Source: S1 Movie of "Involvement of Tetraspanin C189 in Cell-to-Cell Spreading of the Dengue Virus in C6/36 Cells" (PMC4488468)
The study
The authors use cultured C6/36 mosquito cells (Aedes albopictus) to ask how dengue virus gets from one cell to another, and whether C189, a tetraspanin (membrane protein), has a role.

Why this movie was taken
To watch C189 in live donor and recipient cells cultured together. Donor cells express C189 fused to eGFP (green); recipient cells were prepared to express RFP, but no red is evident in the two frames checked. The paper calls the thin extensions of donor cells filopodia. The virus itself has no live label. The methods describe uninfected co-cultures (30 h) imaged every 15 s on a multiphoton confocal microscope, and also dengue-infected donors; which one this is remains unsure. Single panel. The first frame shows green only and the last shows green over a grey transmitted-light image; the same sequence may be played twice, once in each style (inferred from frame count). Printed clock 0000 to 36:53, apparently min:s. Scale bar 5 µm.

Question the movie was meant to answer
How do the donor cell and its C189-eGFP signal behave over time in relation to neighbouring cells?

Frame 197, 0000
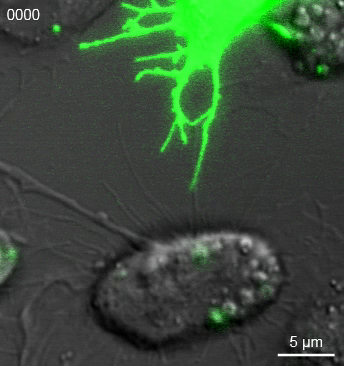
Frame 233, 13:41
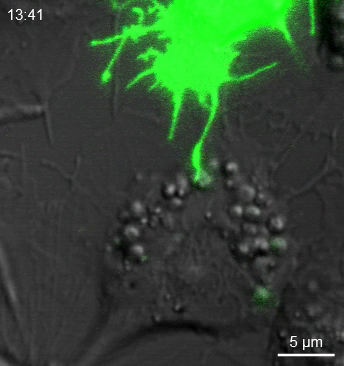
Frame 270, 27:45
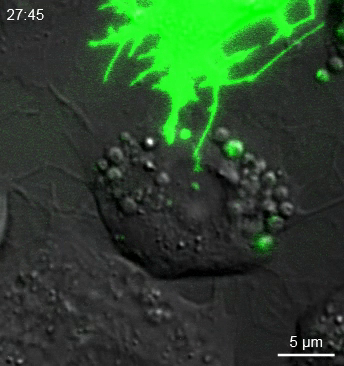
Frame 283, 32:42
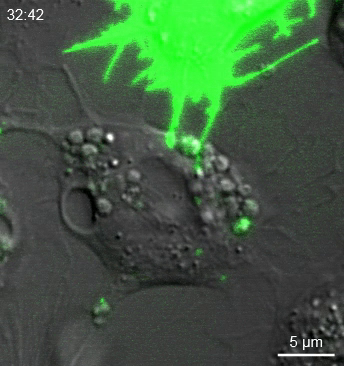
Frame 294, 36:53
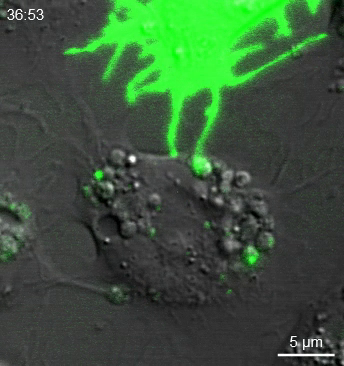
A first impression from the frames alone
A C189-rich swelling reaches the tip as the neighbour arrives, stays while the margin is drawn toward it, and comes off when the neighbour overruns the tip. Frames: the swelling moves about 3 µm outward between 11:24 and 12:33, as the neighbour's front and the filopodium meet. It stays near the tip while the front retreats to 20:32, with the margin still rising toward it. It slides about 1.5 µm back at 22:03-22:49, within the interval in which the front advances about 4 µm, and by 26:14 stands beside an intact shaft as a body about 1 µm wide. Inference: the swelling could mark an adhesion patch that gathers C189 on contact and is sheared off or pinched off when the contact geometry changes. Knowledge: tetraspanins cluster partner proteins and can gather on membrane swellings in other cells. With one event, coincidence remains possible.

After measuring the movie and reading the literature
A filopodium bulge breaks free beside a neighbour
In one cultured mosquito cell, a bright bulge about one micrometre wide slid to near the end of a thin extension lying against a neighbouring cell, shifted back as the neighbour advanced, and then appeared as a separate round body beside the still intact extension; whether the neighbour pulled it off is untested.

What is untested comes first. The movie has no membrane marker on the neighbour, no third dimension and no clean set of filopodia touching nothing, so adhesion, pull and scission cannot be shown. There is one release, from one of three filopodia that carried a bulge, in one donor cell.

The sequence itself is real. A bulge enters the thin shaft from the donor side at frame 31 and travels about 3.3 µm to near the tip by frame 34. It rounds up and stays while the neighbour retreats, and the grey images show the neighbour's margin rising to a point at a knob in the same place. As the neighbour returns, the bulge slides 1.34 µm towards the donor in one frame. Between frames 67 and 68 it becomes a separate sphere about 1 µm wide beside an intact shaft.

Two details change the story. The tip already overlapped the neighbour's front two to six minutes before the bulge arrived, so C189 did not visibly gather at a new contact. And at frame 57, before the main advance, the body already hung to one side of the shaft and then returned.

Did the neighbour pull it off? While attached, its steps correlate modestly with the neighbour's (r=0.54, p=0.018), and after release both move the same way while the donor tip stays put. Several measurements go the other way. At release the body moved sideways and hardly along the neighbour's advance. From frame 60 to 67 the neighbour advanced 0.8 µm and the body did not follow. After release the step correlation is not significant (p=0.105) (all). A left filopodium, not touched by this neighbour's body, gained a bulge and took it back at similar times, and its steps follow the neighbour even better (r=0.75). Yet left and main bulges do not share steps significantly (p=0.21), and unlabelled processes near the left tip spoil it as a control. I put the pull at 45% and donor-driven shedding at 35%.

Afterwards a similar sphere makes jumps of several micrometres and is seen over the neighbour's granules and by its process. Its identity is inferred and uptake is not shown.

The paper uses the movie for delivery of C189 vacuoles at the contact site and shows fixed swellings in Fig 7. Figs 1-5 and S2 were not opened. Contact-pulled scission is already proposed in a review, and similar bodies are known from macrophage filopodia and migrasomes. What remains new is one sideways release.

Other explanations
1) Donor-driven bulging and shedding, with the neighbour incidental (about 35% for the release, and more likely than not for the arrival). For: the left filopodium gains a bulge in frames 28-34 and sends it back in 59-62; its steps correlate with the neighbour's (r=0.75, p=0.003), so such a correlation does not prove contact. Against: left and main bulges do not share steps significantly (r=0.37, p=0.21; positions r=0.73, p=0.003), and only the bulge against the neighbour came off. Thin unlabelled processes come near the left tip, so it is no clean no-contact control.
2) Still held by an invisible tether or in another plane until about frame 77 (about 12%). For: the frame 57 excursion was reversible. Against: later positions many µm away, if identity holds.
3) A vacuole carried inside the filopodium and delivered into the neighbour, as the paper says (about 5%). Against: the body separates sideways and a similar body is later outside the filopodium, over donor and neighbour edges. Later uptake is not excluded.
4) Medium debris, focus change or display fault (about 3%). Against: it arises from the shaft over consecutive frames, and green and grey both show it.

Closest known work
Nearest opened: PMC4488468 (source, partly read): same movie, claims transfer along filopodia at contact, but does not describe this sequence in the passages read. Nearest for mechanism: PMC11257967 (review, passages opened): pulling on protrusions by contact with neighbours is considered a force for tip scission, and tips may bind a recipient and then be cut off. Left as new: one live example in an insect cell in which the body leaves sideways from an intact shaft.
PMC10585809 (passages opened): macrophage filopodial tip vesicles of 500-1500 nm, shed and delivered to fibroblasts; same size and site, different cell; live neighbour-linked release not found in the passages read. PMC9950420 (passages opened): tetraspanin 4 stabilises swellings on retraction fibres that become migrasomes and detach; related protein family, different fibres. PMC7335394 (passages opened, same group): contact-dependent viral RNA transfer and virus aggregates between cells; no live release in the passages read. PMC3496552, PMC8448080: search abstracts only.

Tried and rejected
C189 gathering at contact: rejected as main account, because the bulge enters from the donor side; saturation prevents a concentration test. Arrival timed to first contact: rejected, overlap starts minutes earlier. Release first caused by the overrun: weakened by the frame 57 excursion. r=0.97 as proof of coupling: rejected, one shared advance. Release along the neighbour's line of advance: not seen (0.07 µm against 0.80 µm). Step coupling after release: not significant (p=0.105). One donor-wide driver moving both bulges: not significant by steps (p=0.21). Left filopodium as clean control: rejected, processes near its tip. Automatic granule search jumped between objects and was replaced by local tracking from frame 48. Row-sum tip readout was contaminated by the granule in some frames. The earlier figure of 2.6 µm for the neighbour's advance is corrected to about 2.2 µm.

